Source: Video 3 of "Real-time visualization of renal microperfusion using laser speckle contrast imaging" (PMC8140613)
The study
The authors keep slaughterhouse pig kidneys perfused outside the body with warm, oxygenated, diluted pig blood, change the blood supply in several ways, and compare laser speckle contrast imaging (LSCI) of the kidney surface with total arterial flow and with sidestream dark-field (SDF) microscopy.

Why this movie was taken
It records LSCI and SDF simultaneously on one kidney while a balloon catheter in an arterial branch is inflated, then released (short occlusion protocol, 5 min). Left: pseudo-colour LSCI map of perfusion, from speckle blurring by moving red blood cells; no colour bar is printed. Right: greyscale SDF view (green light absorbed by haemoglobin, so red blood cells look dark; field about 1 mm²), linked by dashed lines to the small box at left. The renal capsule was removed locally for SDF; LSCI was measured about 1 cm from the SDF camera. Acquisition was 3.125 frames/s (LSCI) and 10 frames/s (SDF); playback speed is not stated and there is no clock or scale bar.

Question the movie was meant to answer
How do the LSCI map and the SDF image each behave when local arterial supply is changed, and do they agree?

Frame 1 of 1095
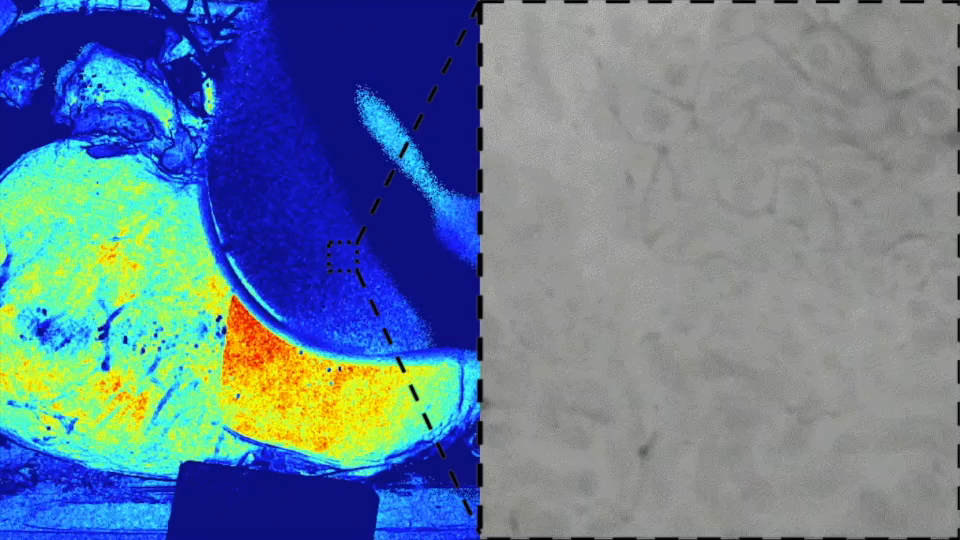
This is a pig kidney kept alive outside the body by warm, oxygenated, diluted blood pumped into its renal artery. Inside, the artery divides into segmental, interlobar, arcuate and interlobular branches, and afferent arterioles feed the glomeruli. Efferent arterioles then supply the peritubular capillaries, which wrap the cortical tubules, deliver oxygen and take back reabsorbed fluid. Renal arteries are functionally end-arteries with little collateral supply, so inflating a balloon in one branch should starve that branch's territory and spare its neighbours. Release then tests whether the microvessels refill.

The kidney now appears perfused, presumably before inflation. LSCI reports red-cell motion over the whole exposed surface, with no sharply bounded low-flow territory. Signal is highest beside the SDF camera, across an abrupt straight border. That border is probably the edge of the stripped capsule, so the step need not mean a real difference in flow. The low-signal body over the sampling box is probably the camera itself, which hides the tissue it images.

In SDF, thin dark lines of red cells curve around paler rounded profiles, as peritubular capillaries do around tubules. Their contrast is faint, consistent with diluted blood and partly with focus. One still cannot show whether those cells are moving.

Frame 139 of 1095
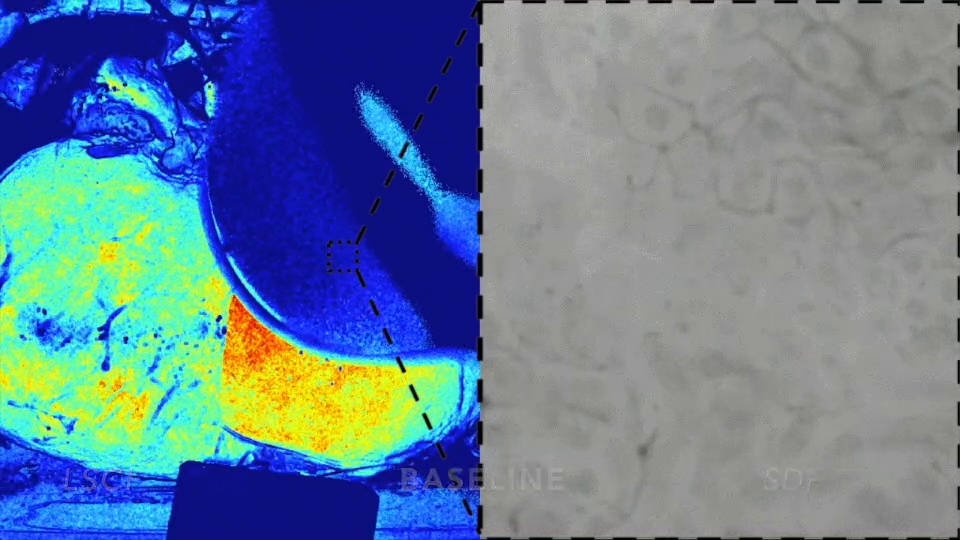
The kidney holds a steady baseline: the on-screen caption confirms that the balloon is not yet inflated, so this is the reference state. Cortical red-cell motion keeps the same pattern, with the same patches of higher signal and no territory dropping out. The cortex brightens and dims by a few per cent, but the bloodless camera body flickers in step with it, so shared movement or illumination explains this better than changing flow. The hilar tissue rises and falls more strongly and slowly, probably because it is moving.

In SDF, the brightness of the whole field beats rapidly, by about 1%, as expected if the microvessels hold a little more haemoglobin at each pump pulse. The peritubular capillaries stay in place around the same tubules. Some loops look more continuous than at the start, probably because red cells fill a given segment unevenly from moment to moment in diluted blood, or because the focus shifts slightly. This is not evidence of newly opened capillaries. So far the two methods agree only in showing a stable, blood-filled cortex; the useful comparison comes when arterial inflow falls.

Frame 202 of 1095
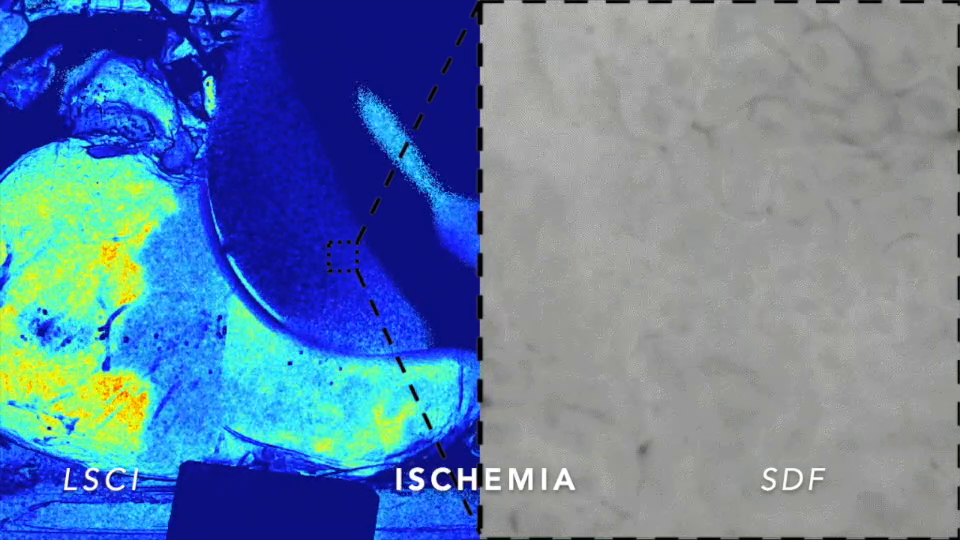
The balloon now cuts off one arterial branch, and its cortical territory loses flow while its neighbours stay perfused. Red-cell motion falls across the whole territory together rather than as a spreading front, beginning near frame 177 and half complete by about frame 193, leaving a scalloped border. This is the end-artery pattern, with neighbouring branches supplying little across the boundary. Spared cortex brightens as the territory falls, probably because blood is diverted into open branches.

The low-flow region spans the presumed capsule edge, and the step there persists, supporting an optical contribution. The remaining signal need not be directed flow, since red-cell jostling and tissue movement also blur speckle; brighter patches near the far pole fall much later and may retain some supply.

In SDF, the peritubular loops and the rapid beat persist almost unchanged until about frame 197. Only then does the field begin to pale and the loops to weaken. Capillaries could hold their blood for a while after inflow falls, but a persisting beat suggests that the two recordings may also be imperfectly aligned. LSCI thus shows the loss first and SDF has only begun to.

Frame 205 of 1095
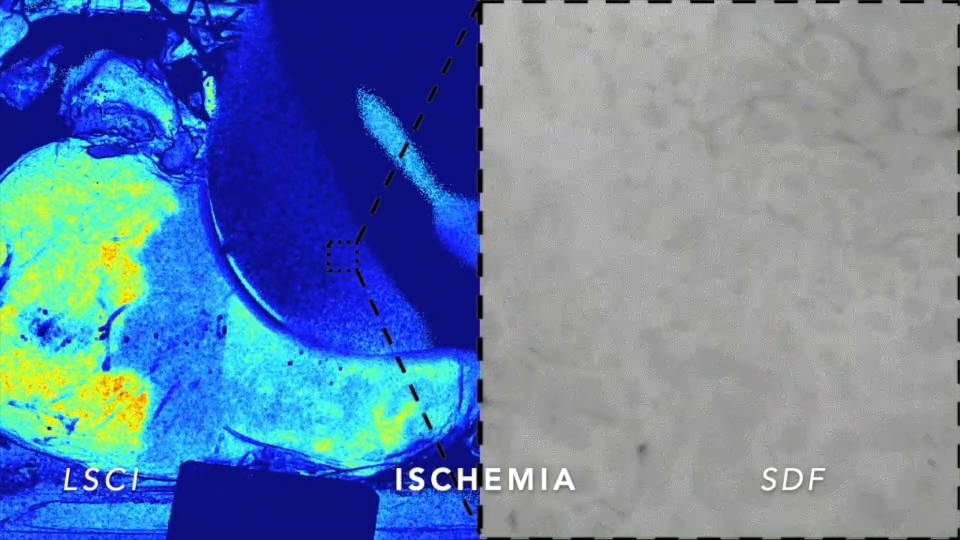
The occluded cortex begins to blanch: its whole SDF field lightens quickly over these few frames, as expected if the microvessels are losing haemoglobin. A branching capillary junction and the curved segment beneath it, both distinct at first, lose contrast, whereas several vessels around neighbouring tubules remain. Blood already in the capillaries is probably draining toward the veins without arterial replacement, with some segments narrowing as pressure falls. Patchy loss would fit unequal drainage paths.

The cortex also starts to slide and change focus beneath the camera: some tubule profiles become clearer as others blur, perhaps because the tissue is losing turgor. Fading of single vessels therefore cannot be read as a count of emptied capillaries, but defocus alone would not lighten the whole field.

LSCI keeps falling across the territory, more slowly than before. The territory's border holds, with no sign of collateral rescue. Both methods are now moving in the same direction.

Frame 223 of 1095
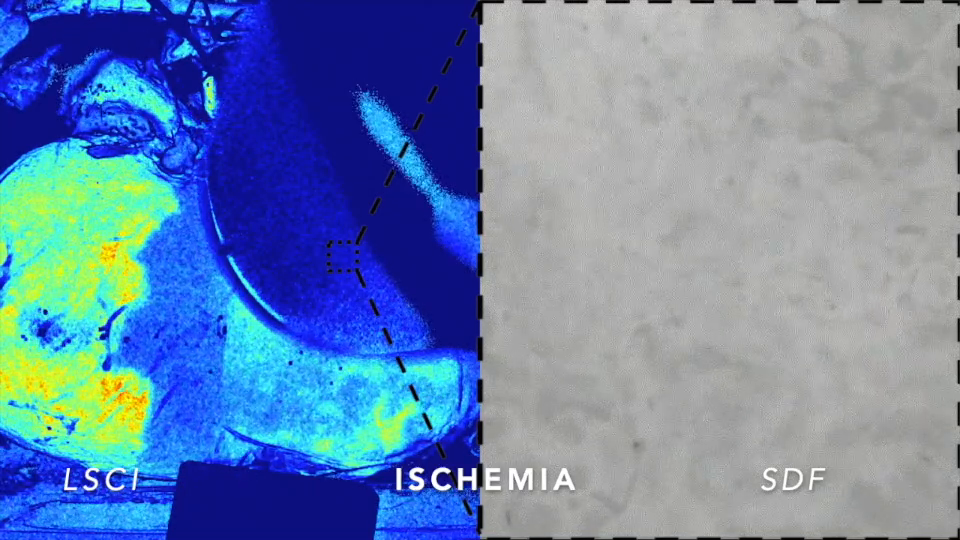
The ischaemic cortex is blanching: its peritubular capillaries lose most of their remaining visible red cells, and the tissue between them pales. In SDF, the network around the tubules breaks into short, isolated segments while the whole field lightens gradually. With inflow blocked, blood probably keeps draining toward the veins as pressure equalises, leaving less haemoglobin to absorb the light. Camera gain could also lighten the field. Clusters of red cells probably lodge where drainage is poor, as a few dark fragments persist.

The tissue drifts only slightly, but some short segments become clearer as others fade, so changing focal depth still contributes. Loss of vessel contrast therefore does not show that every capillary is empty.

LSCI keeps the same sharp territory, with a slight further fall inside it and no recovery from the border. Red-cell motion began to fall about 20 frames before the cortex visibly paled, although imperfect alignment of the recordings could account for some of that gap. The methods agree on ischaemia but report different quantities.

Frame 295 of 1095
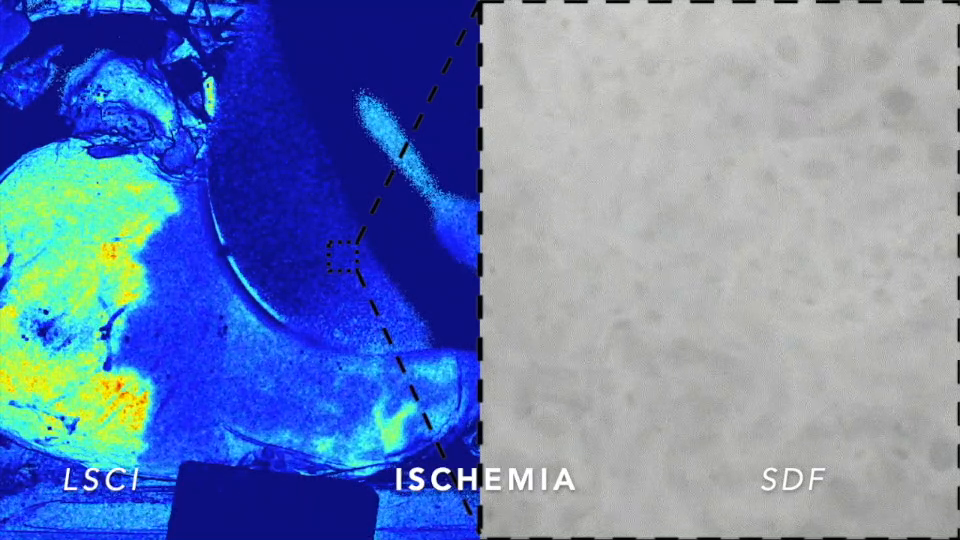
The occluded cortex is losing its residual red-cell motion in a second, slower phase. After the steep initial fall, LSCI declines gradually across the territory, most clearly in the presumed decapsulated region, while spared cortex stays high. A general fall in pump flow is therefore unlikely. Probably the remaining pressure gradient is running down and drainage toward the veins is ceasing. The step at the capsule edge shrinks too, so it depended partly on motion, as expected if the capsule damps the moving signal.

Patches near the far pole decline as well but keep a higher signal, perhaps from residual supply. The scalloped border holds, with no collateral rescue.

In SDF, the peritubular network is now almost unreadable, and the field pales further before levelling off. The cortex slides steadily beneath the camera, by roughly 40 µm if the field is 1 mm across, which fits tissue losing turgor. A rounded dark spot becomes more distinct and moves with the surrounding tubule profiles, so it belongs to the tissue: possibly trapped blood, or a tubule profile at a shifted focal depth.

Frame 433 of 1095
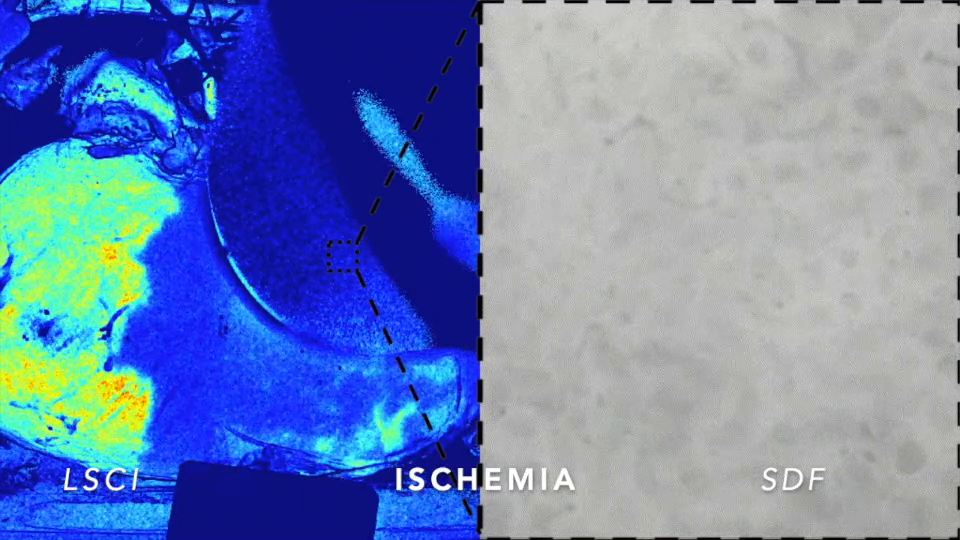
The occluded territory has settled into sustained ischaemia. Residual red-cell motion barely falls further: small rises and dips come and go in step with spared cortex, so they are not local flow, and the slow decline has levelled off, as expected once drainage has nearly run out. The scalloped border does not move inward and spared cortex stays high, so neighbouring branches still provide no visible collateral rescue. Patches near the far pole stay brighter than their surroundings, but the strongest is still losing signal slowly. That fits a small supply or slow drainage that is running down, though LSCI cannot exclude an optical cause.

In SDF, no continuous peritubular network returns; the cortex stays pale, with faint rounded profiles and a few short dark fragments. The cortex keeps sliding at a steady pace. The dark spot I noted earlier travels with it and grows paler, while another dark fragment slides into view near the field edge. Both therefore look like tissue features carried along, with focus or blood content changing. Some rounded profiles are probably tubules, visible without blood-filled capillaries outlining them. Both methods still agree on absent effective perfusion.

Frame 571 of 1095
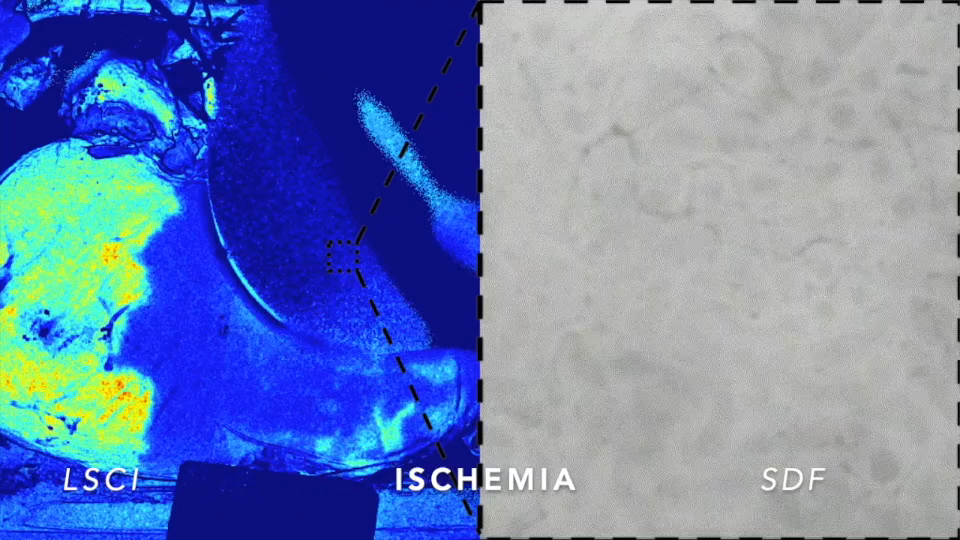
The occluded territory remains ischaemic, with no sign of reperfusion. Residual red-cell motion stays near its floor and its scalloped border holds, while spared cortex keeps its flow. The strongest patch near the far pole weakens by more than its flicker, so whatever supply or drainage sustained it is still running down. The hilar tissue brightens and dims in the same regular cycle as at baseline, about once every 105 frames. That is far slower than the SDF beat and untouched by the occlusion. It is probably slow contraction of the renal pelvis or ureter, whose pacemaker cells are spontaneously active in the mouse (PMC9614935), rather than pump pulsation.

In SDF, a few peritubular segments become more distinct, including a branching junction and short curved pieces beside tubules, while several rounded profiles blur. Without an LSCI rise, this is more likely a change in focal depth as the slack cortex keeps sliding than fresh inflow, although slow redistribution of trapped red cells is possible. The junction resembles the one that faded early in the occlusion, so that fading was probably partly defocus: some capillaries retain stalled blood. SDF visibility thus reports blood content and focus, not flow alone.

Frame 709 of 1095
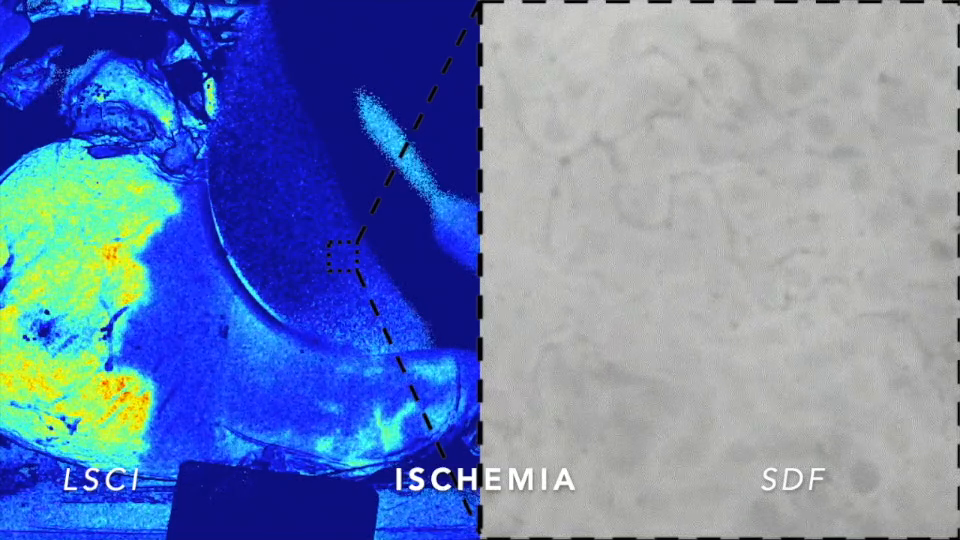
The occluded cortex stays ischaemic, but more of its peritubular network becomes traceable. In SDF, fine winding lines gradually link the branching junction to loops around neighbouring tubules, without a sudden refilling. The junction and a rounded dark body near the edge of the field move together by roughly 40 µm, part of the same steady slide since the occlusion, so the cortex is moving relative to the SDF camera and a better focal plane probably explains much of the gain. The lines stay thin and faint, fitting capillaries that hold a few stalled red cells. The field is also very slightly darker than early in the ischaemia, which focus alone would not explain. A slow trickle past the balloon, backflow from veins, or simply different tissue sliding into view could do this.

LSCI gives no support for returning flow: signal in the presumed decapsulated cortex ends slightly higher, but so does spared cortex, and the gain lies within a flicker that the bloodless camera body shares. The territory's border does not retreat, so effective supply has not returned. SDF now looks more vascular while LSCI still reports ischaemia: visible capillaries are not necessarily perfused ones.

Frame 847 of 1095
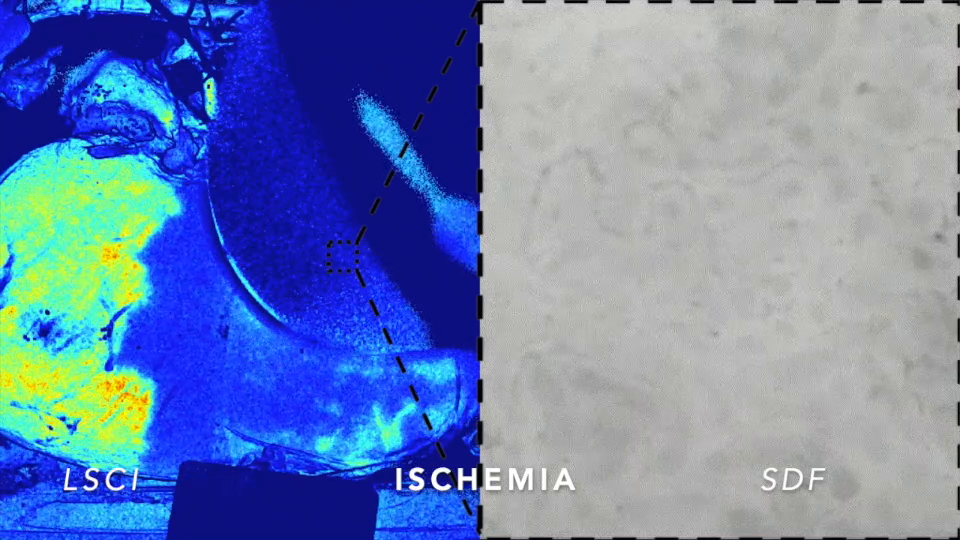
The occluded cortex remains ischaemic, and the capillary network that had become traceable is lost again. In SDF, the branching junction and its winding connections gradually fade, leaving a few faint loops around tubules. The rounded dark body near the field edge shifts and blurs, while small dark spots elsewhere become more distinct. This mixture again points to cortex sliding through the SDF focal plane, although slow loss of the few stalled red cells could add to it.

LSCI shows no matching change: the territory's border stays fixed, and signal in the presumed decapsulated cortex only flickers around its low level, in step with spared cortex. A trickle past the balloon or venous backflow therefore remains unsupported by measured flow. Spared cortex keeps its flow, and the hilar signal rises and subsides as before. Capillary visibility has now increased and decreased without a change in measured flow, so it is a poor guide to perfusion here.

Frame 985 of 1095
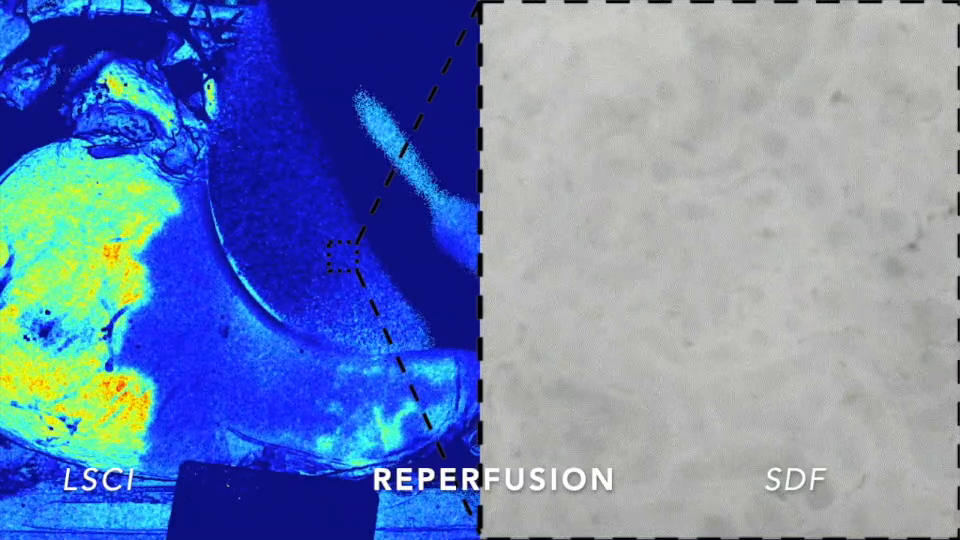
The occluded cortex has not refilled, although the caption now announces reperfusion. LSCI keeps the territory near its floor, the scalloped border does not retreat and the step at the presumed capsule edge remains weak. The caption probably precedes balloon release, or blood has not yet reached the cortical surface. Failed reflow through damaged or plugged microvessels is possible in ischaemic kidneys generally, but cannot be judged before inflow is known to be restored. The hilar tissue ends brighter, yet it rose and fell similarly earlier in this interval, so this is not evidence of release.

In SDF, a few peritubular loops briefly become clearer and fade, again without a change in LSCI. Rounded grey profiles, probably tubules, then stand out more, and the dark fragments near the field edge sharpen and shift. Cortex moving through the focal plane explains this better than refilling, because no continuous blood-filled network returns. Both methods still indicate ischaemia.

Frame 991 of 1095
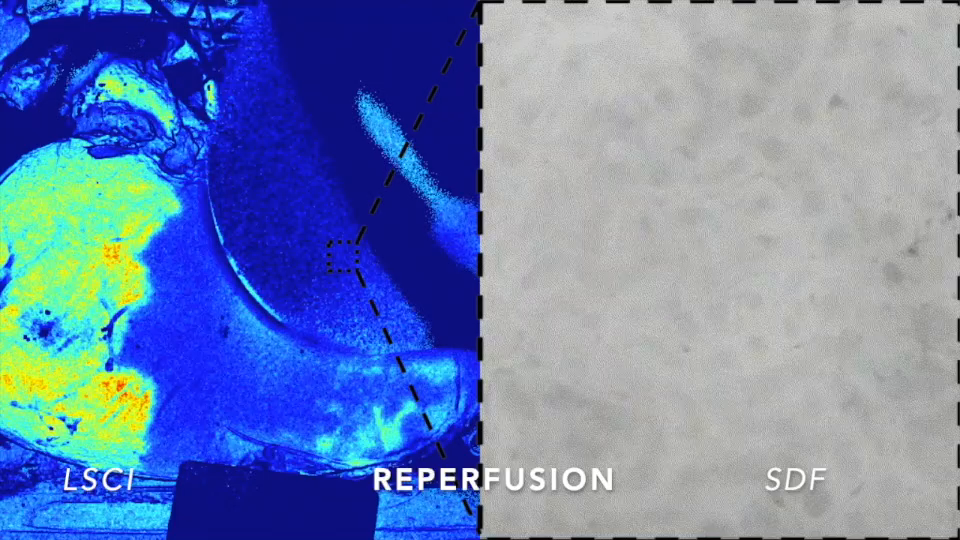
The occluded cortex is still not reperfused. In LSCI, red-cell motion across the territory stays at its floor, with any difference no larger than flicker. The scalloped border keeps its outline, spared cortex stays well perfused, and the hilar tissue shows no sustained rise. Neither a filling front nor a general recovery has begun, so inflow has probably not yet reached the surface microvessels.

In SDF, the whole field jumps by about 10 µm near frame 989, the largest single displacement since the occlusion began and in a different direction from the slow slide. Handling of the catheter, or the first deflation of the balloon, probably jolted the cortex. The last faint peritubular loops lose contrast, while a small dark spot sharpens and the dark fragments near the field edge move with the rest. Such opposite changes fit cortex moving through the focal plane better than further emptying. Returning red cells should instead darken continuous capillaries around the tubules, and none do. Both methods still agree on ischaemia.

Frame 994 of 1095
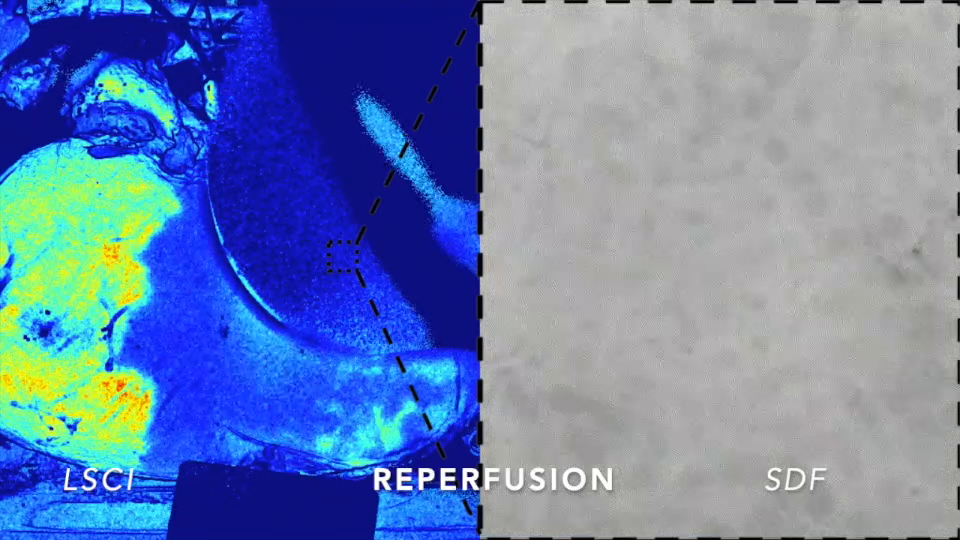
The occluded cortex is receiving its first returning blood. In SDF, the whole field darkens, and a short branching segment, probably a peritubular capillary, appears where there was almost no contrast, with a few faint linear pieces elsewhere. The long slide of the cortex reverses in the same frames. Balloon release would do this by re-expanding slack cortex and bringing red cells, and so haemoglobin, back into some capillaries. Movement also changes which rounded profiles are sharp: one dark body near the field edge blurs while another spot stays in place. No continuous network has filled.

LSCI begins to rise at the same moment, faintly but just beyond its late-ischaemic flicker, most in the presumed decapsulated cortex. Two recordings changing together make a camera or editing step unlikely. The territory's scalloped border is unchanged and spared cortex keeps its flow, so the rise is inside the starved territory and not a general brightening. Red-cell motion is still far below the perfused level.

